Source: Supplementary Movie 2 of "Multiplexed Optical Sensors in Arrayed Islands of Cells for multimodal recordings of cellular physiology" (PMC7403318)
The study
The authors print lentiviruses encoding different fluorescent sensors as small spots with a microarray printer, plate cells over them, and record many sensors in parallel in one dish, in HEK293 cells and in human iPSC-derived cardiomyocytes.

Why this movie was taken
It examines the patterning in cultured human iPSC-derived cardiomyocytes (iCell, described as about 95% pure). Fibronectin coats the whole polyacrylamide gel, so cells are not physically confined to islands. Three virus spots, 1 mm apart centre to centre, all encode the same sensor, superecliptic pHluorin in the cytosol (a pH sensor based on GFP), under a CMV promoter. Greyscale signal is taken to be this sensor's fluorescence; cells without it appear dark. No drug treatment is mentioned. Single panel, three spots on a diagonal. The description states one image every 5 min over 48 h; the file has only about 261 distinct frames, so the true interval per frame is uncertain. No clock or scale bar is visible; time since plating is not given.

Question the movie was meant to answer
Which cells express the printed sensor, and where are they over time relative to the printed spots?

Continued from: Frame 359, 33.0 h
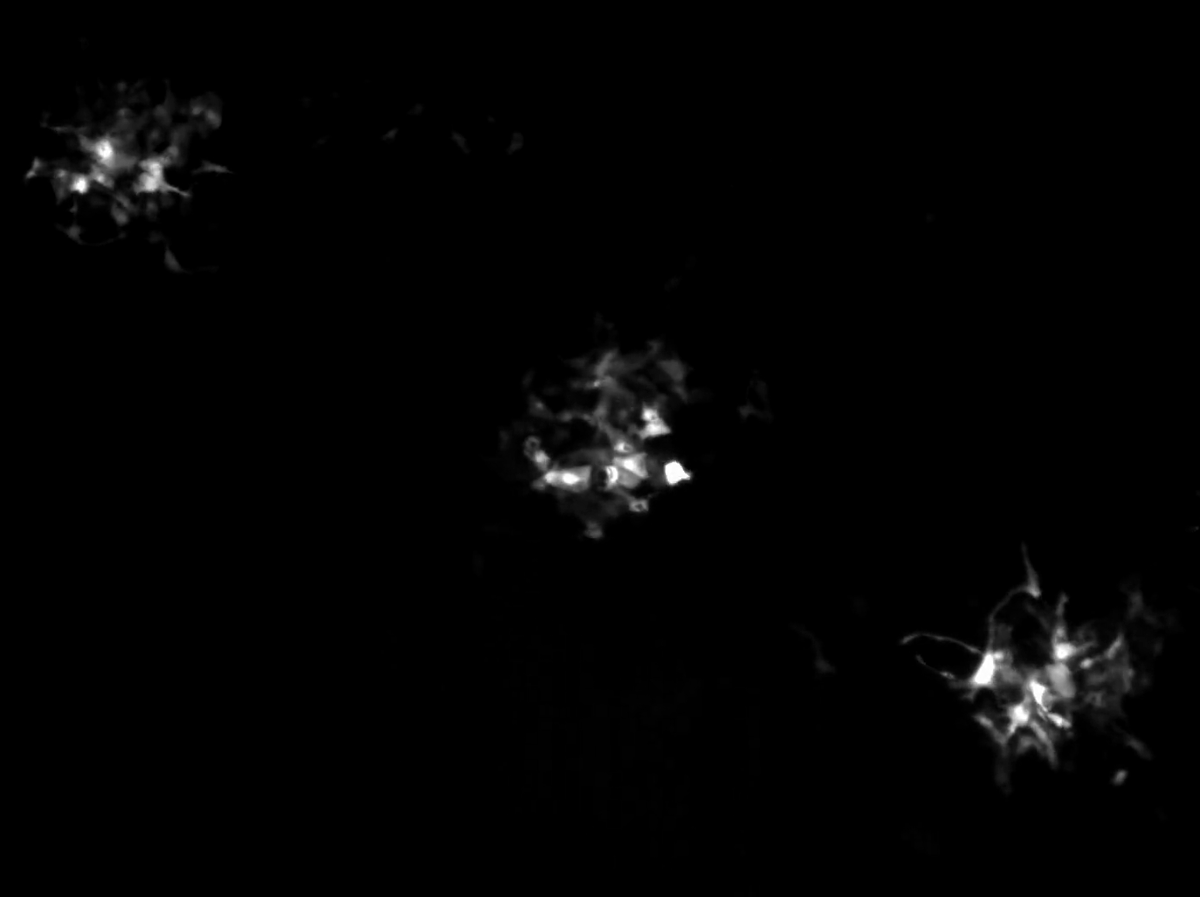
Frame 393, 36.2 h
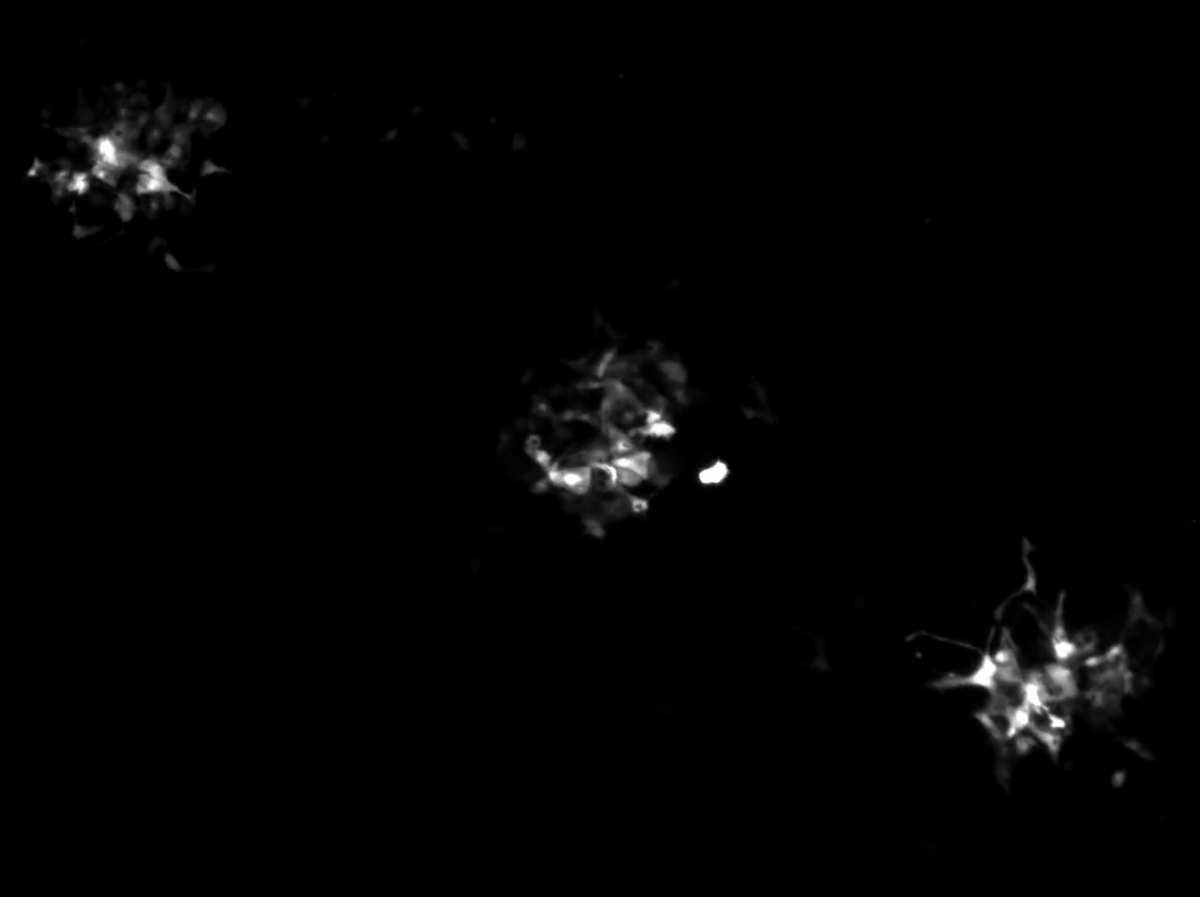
The departed cell reverses and crawls away from the central spot, so meeting the cluster's margin did not anchor it. It pushes a forked front outward by 33.6 h and stretches into it by 34.1 h. A second split front follows at 34.6 h, then the leading end bends and the rear draws in until the cell is compact at 36.2 h. Its body shifts about 80 µm, again by protrusion followed by rear retraction. Turning away after possible contact resembles contact inhibition of locomotion, known in fibroblasts, but contact was never resolved and a random turn is equally possible.

In the lower spot, the edge cell replaces its failing lower arm: the beaded strand breaks up, leaving a dot near its former tip, while a broader process grows outward from the cell base after 34.1 h. The neighbour's arched leg thins and appears interrupted by 36.2 h as its spike gains a swollen tip, so the earlier refilling was temporary. The gaps gain no new labelled population.

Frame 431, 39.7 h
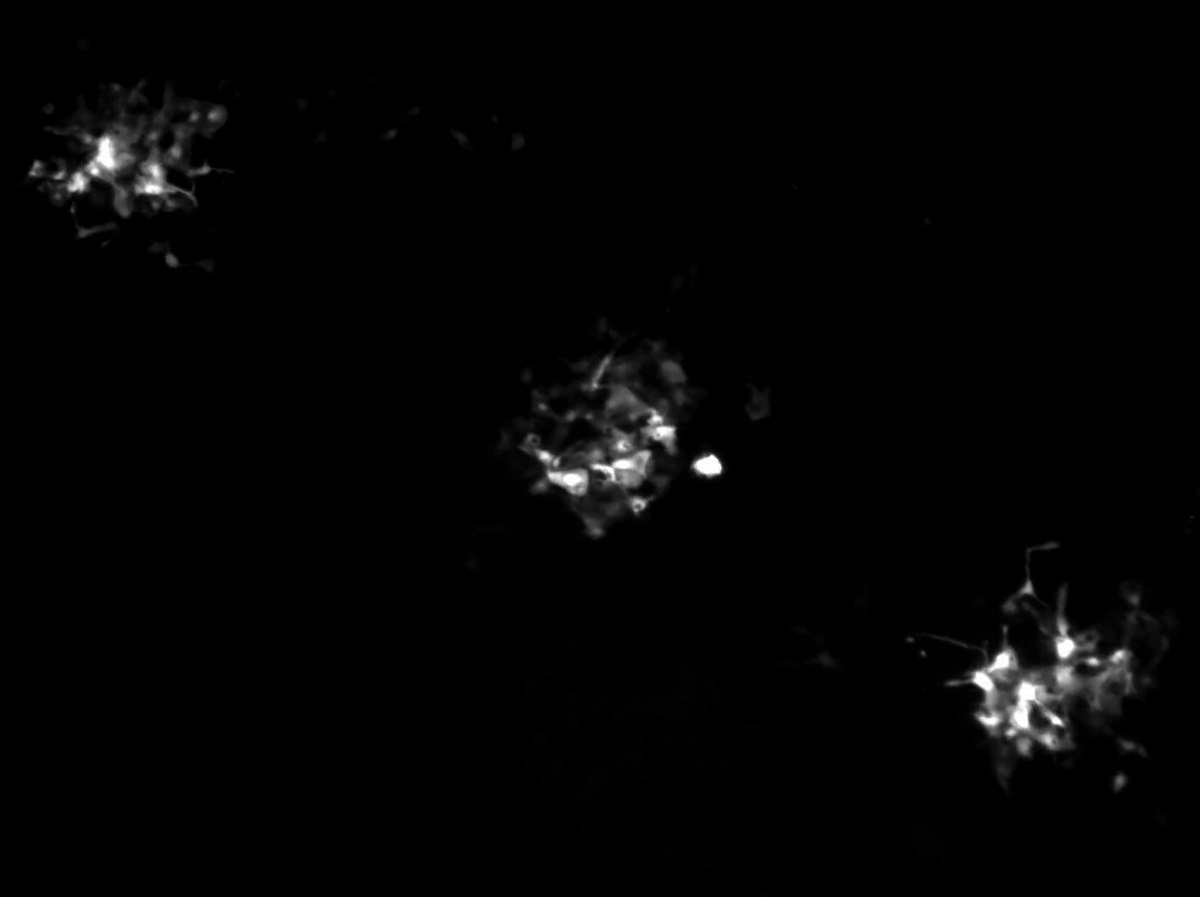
The departed cell switches from crawling to probing on the spot. It changes between angular and rounded forms, pushes a short process toward the central cluster at 37.9 to 38.5 h, and withdraws it by 39.1 h, with a net shift of only about 15 µm. Protrusion therefore continues, but probably without front adhesions strong enough to move the body. This renewed reach toward the cluster weakens the idea that contact had repelled it.

In the lower spot, the edge cell withdraws: its newer, broader process narrows and shortens by roughly 40 µm, most clearly after 38.5 h, while its base compacts. The older arm persists as a faint, broken strand, consistent with weakening attachment and loss of cytosol. The neighbour's spike instead turns sharply, its tip growing sideways by about 40 µm and already bent by 37.0 h. That tip may be following an unseen cell border or a new adhesion site.

The gaps gain no new labelled population, so turnover of processes still leaves the pattern intact.

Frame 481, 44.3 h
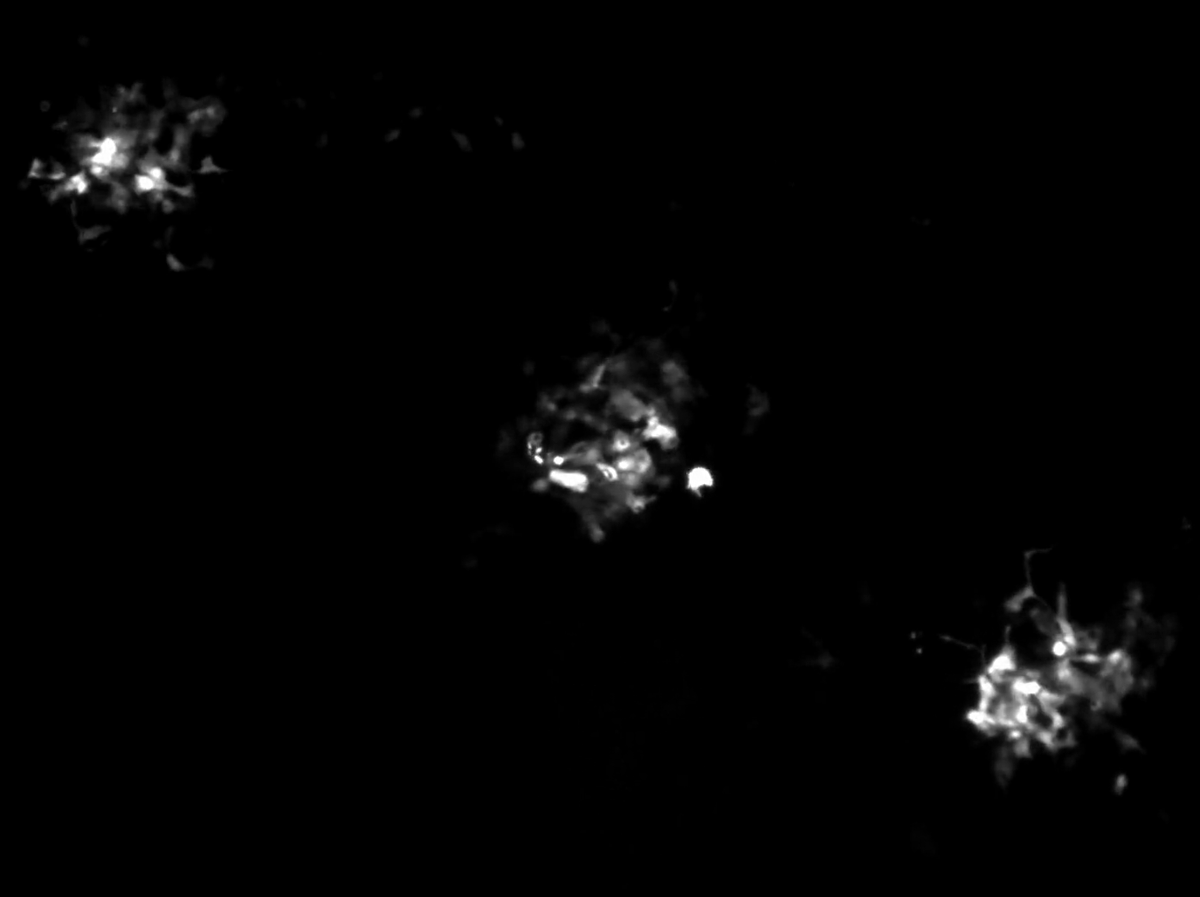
A cell at the outer edge of the central spot, on the side away from the departed cell, appears to die: between 42.0 and 42.7 h its body bends and breaks into bright rounded pieces, which persist at 44.3 h. Apoptotic blebbing and fragmentation would fit. Violent retraction into beads is possible too, and without a death marker I cannot separate them. The brightness probably comes from cytosol packed into taller fragments, since cytosolic acidification accompanies apoptosis in other cells [PMC5081517] and would dim pHluorin.

In the lower spot, the edge cell gives up its outward reach. Its broader process is nearly gone by 44.3 h, while its body lies along the cluster margin beside a brightening neighbour. The older arm breaks near its end by about 43 h, so its tip joins the dot left earlier by the lower arm as a second stranded remnant, probably membrane-bound and still adhered. The neighbour's spike thins as well, and a cell beside it rounds up.

The departed cell still tests directions, reaching toward the cluster by about 41 h, then spreading three-cornered at 43.6 h and compacting, for a net shift of about 30 µm. The gaps gain no new labelled population.

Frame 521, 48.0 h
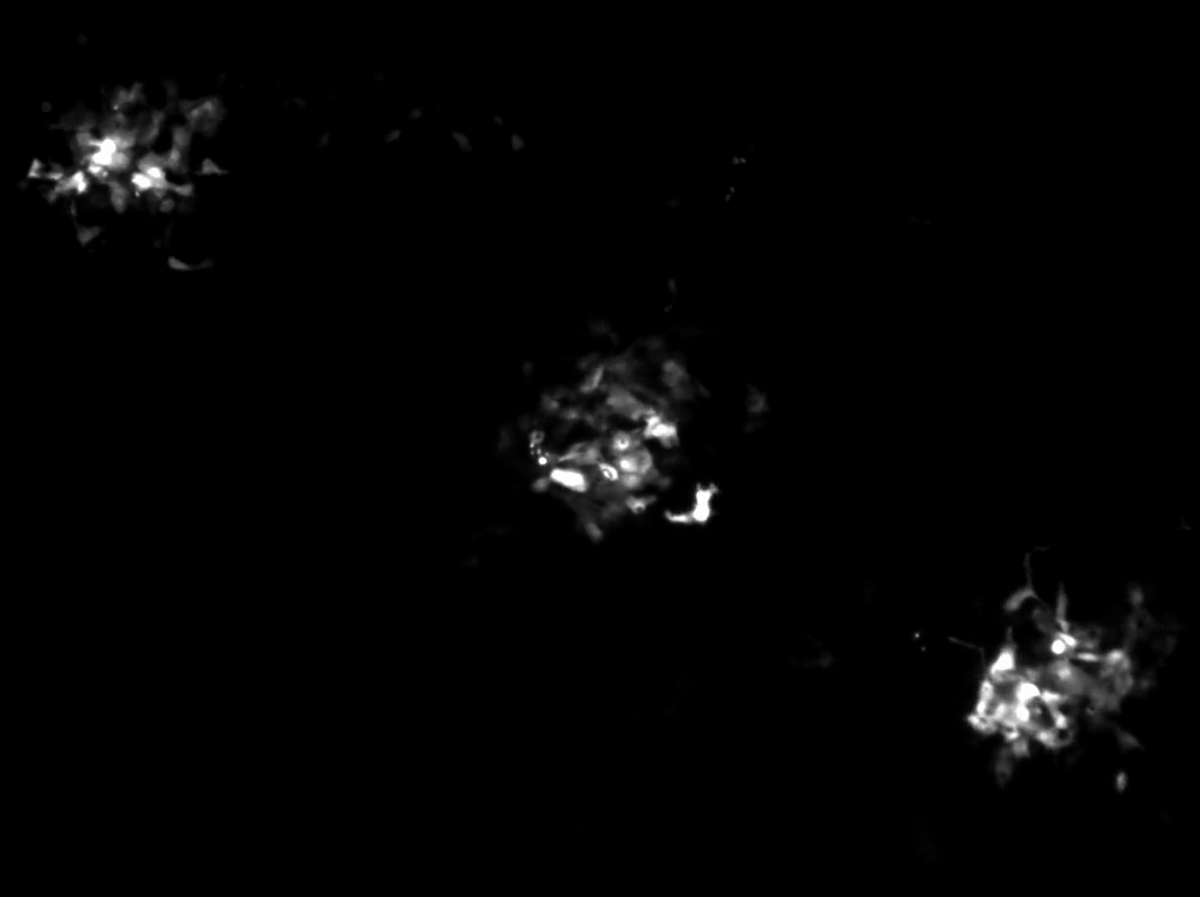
The departed cell resumes crawling along the central spot's margin. It pushes a lobe forward by 45.0 h, making a dumbbell, and stretches further until 46.2 h. The trailing end then draws in and the cell compacts by 46.8 h, with its body about 35 µm along. The dumbbell resembled cytokinesis, but the cell remains one body, so protrusion followed by rear retraction fits better. By 48.0 h it extends a roughly 50 µm process toward the cluster.

The fragmented cell's largest piece vanishes in one step at about 47.4 h, while its smaller beads dim and one round piece stays bright. None respreads, which strengthens the case for death over temporary retraction; a sudden loss suggests that piece detached or burst, and acidification, leakage or uptake by neighbours could dim the rest. In the lower spot, one stranded remnant fades while the other condenses into a brighter dot, and the neighbour's spike fades.

Tiny paired specks appear abruptly about 600 µm from the central spot at 45.0 h and again at 48.0 h. They are too small for cell bodies and the first pair never moves, so they are probably settled debris from dead cells. After 48 h, labelled cells still mark all three spots: they remodel extensively but rarely leave, so limited migration preserves the pattern without physical confinement.

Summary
Cells landing on printed lentivirus integrate the sensor gene, and CMV drives pHluorin in their cytosol. The label therefore follows each cell, so a spot persists only if its cells stay.

Expression was already under way at 0 h. Over 48 h, labelled cells extended, bent and withdrew processes, presumably by actin protrusion, adhesion to fibronectin and myosin-driven retraction, while most cell bodies kept their places. The central spot's brightest cell left its cluster at about 8 to 12 h. It then alternated crawling and probing, staying roughly 250 µm or less from the spot's centre. In the lower spot, an edge cell's arms closed around a dark space (23.4 to 24.7 h), opened into a fork (25 to 27 h), bowed together again without meeting (29.9 h), then failed, leaving two remnants by 43 h. One central-spot cell broke into rounded pieces at 42.0 to 42.7 h and probably died; its largest piece vanished at 47.4 h. By 48 h many clustered cells were brighter and more compact.

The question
The movie answers where labelled cells are clearly, but which cell types they are only partly. From 0 to 48 h, expressing cells stayed concentrated at all three spots, each cluster spanning about 350 µm, and no labelled population filled the gaps. Exceptions were few: dim cells near the upper spot and between the central and lower spots, present from 0 h, and the departed cell (18.3, 29.9, 36.2 and 48.0 h). A dim cell beside the central spot, separate from about 6 h, drifted some 75 µm outward by 48 h and is a second, slower mover. Cell type, unlabelled cells and therefore infection efficiency are invisible, and infection itself preceded the movie. With one sensor, exchange between spots could not be recognised.

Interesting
1. The brightest central cell was also the most mobile. The authors' description says highly motile cells are likely not cardiomyocytes. Non-myocytes may take up more virus or drive CMV harder, so rare contaminants could be over-represented among strays. With one cell, confidence is low, and the slower mover was dim. Troponin and vimentin staining after tracking many cells would test it.

2. Each cluster's total signal rose two- to threefold over 48 h, a lower limit because bright cells are clipped, as long-processed cells became more compact. Thickening or compaction mainly redistributes signal, so accumulating sensor is the likelier main cause, although rising cytosolic pH or drifting focus could contribute. I am confident of the rise, less so of its cause. A pH-insensitive co-expressed protein, pH calibration and membrane labelling would separate these.

3. Dim outliers near the upper spot faded in one step before 1 h, together with that spot, so the fade was probably optical. The main cells of the row kept nearly their places for 48 h and recovered or exceeded their early brightness. They may reflect stray virus rather than migration, with moderate confidence. Imaging from plating, with labelled virus and nuclei, would show where infection began.

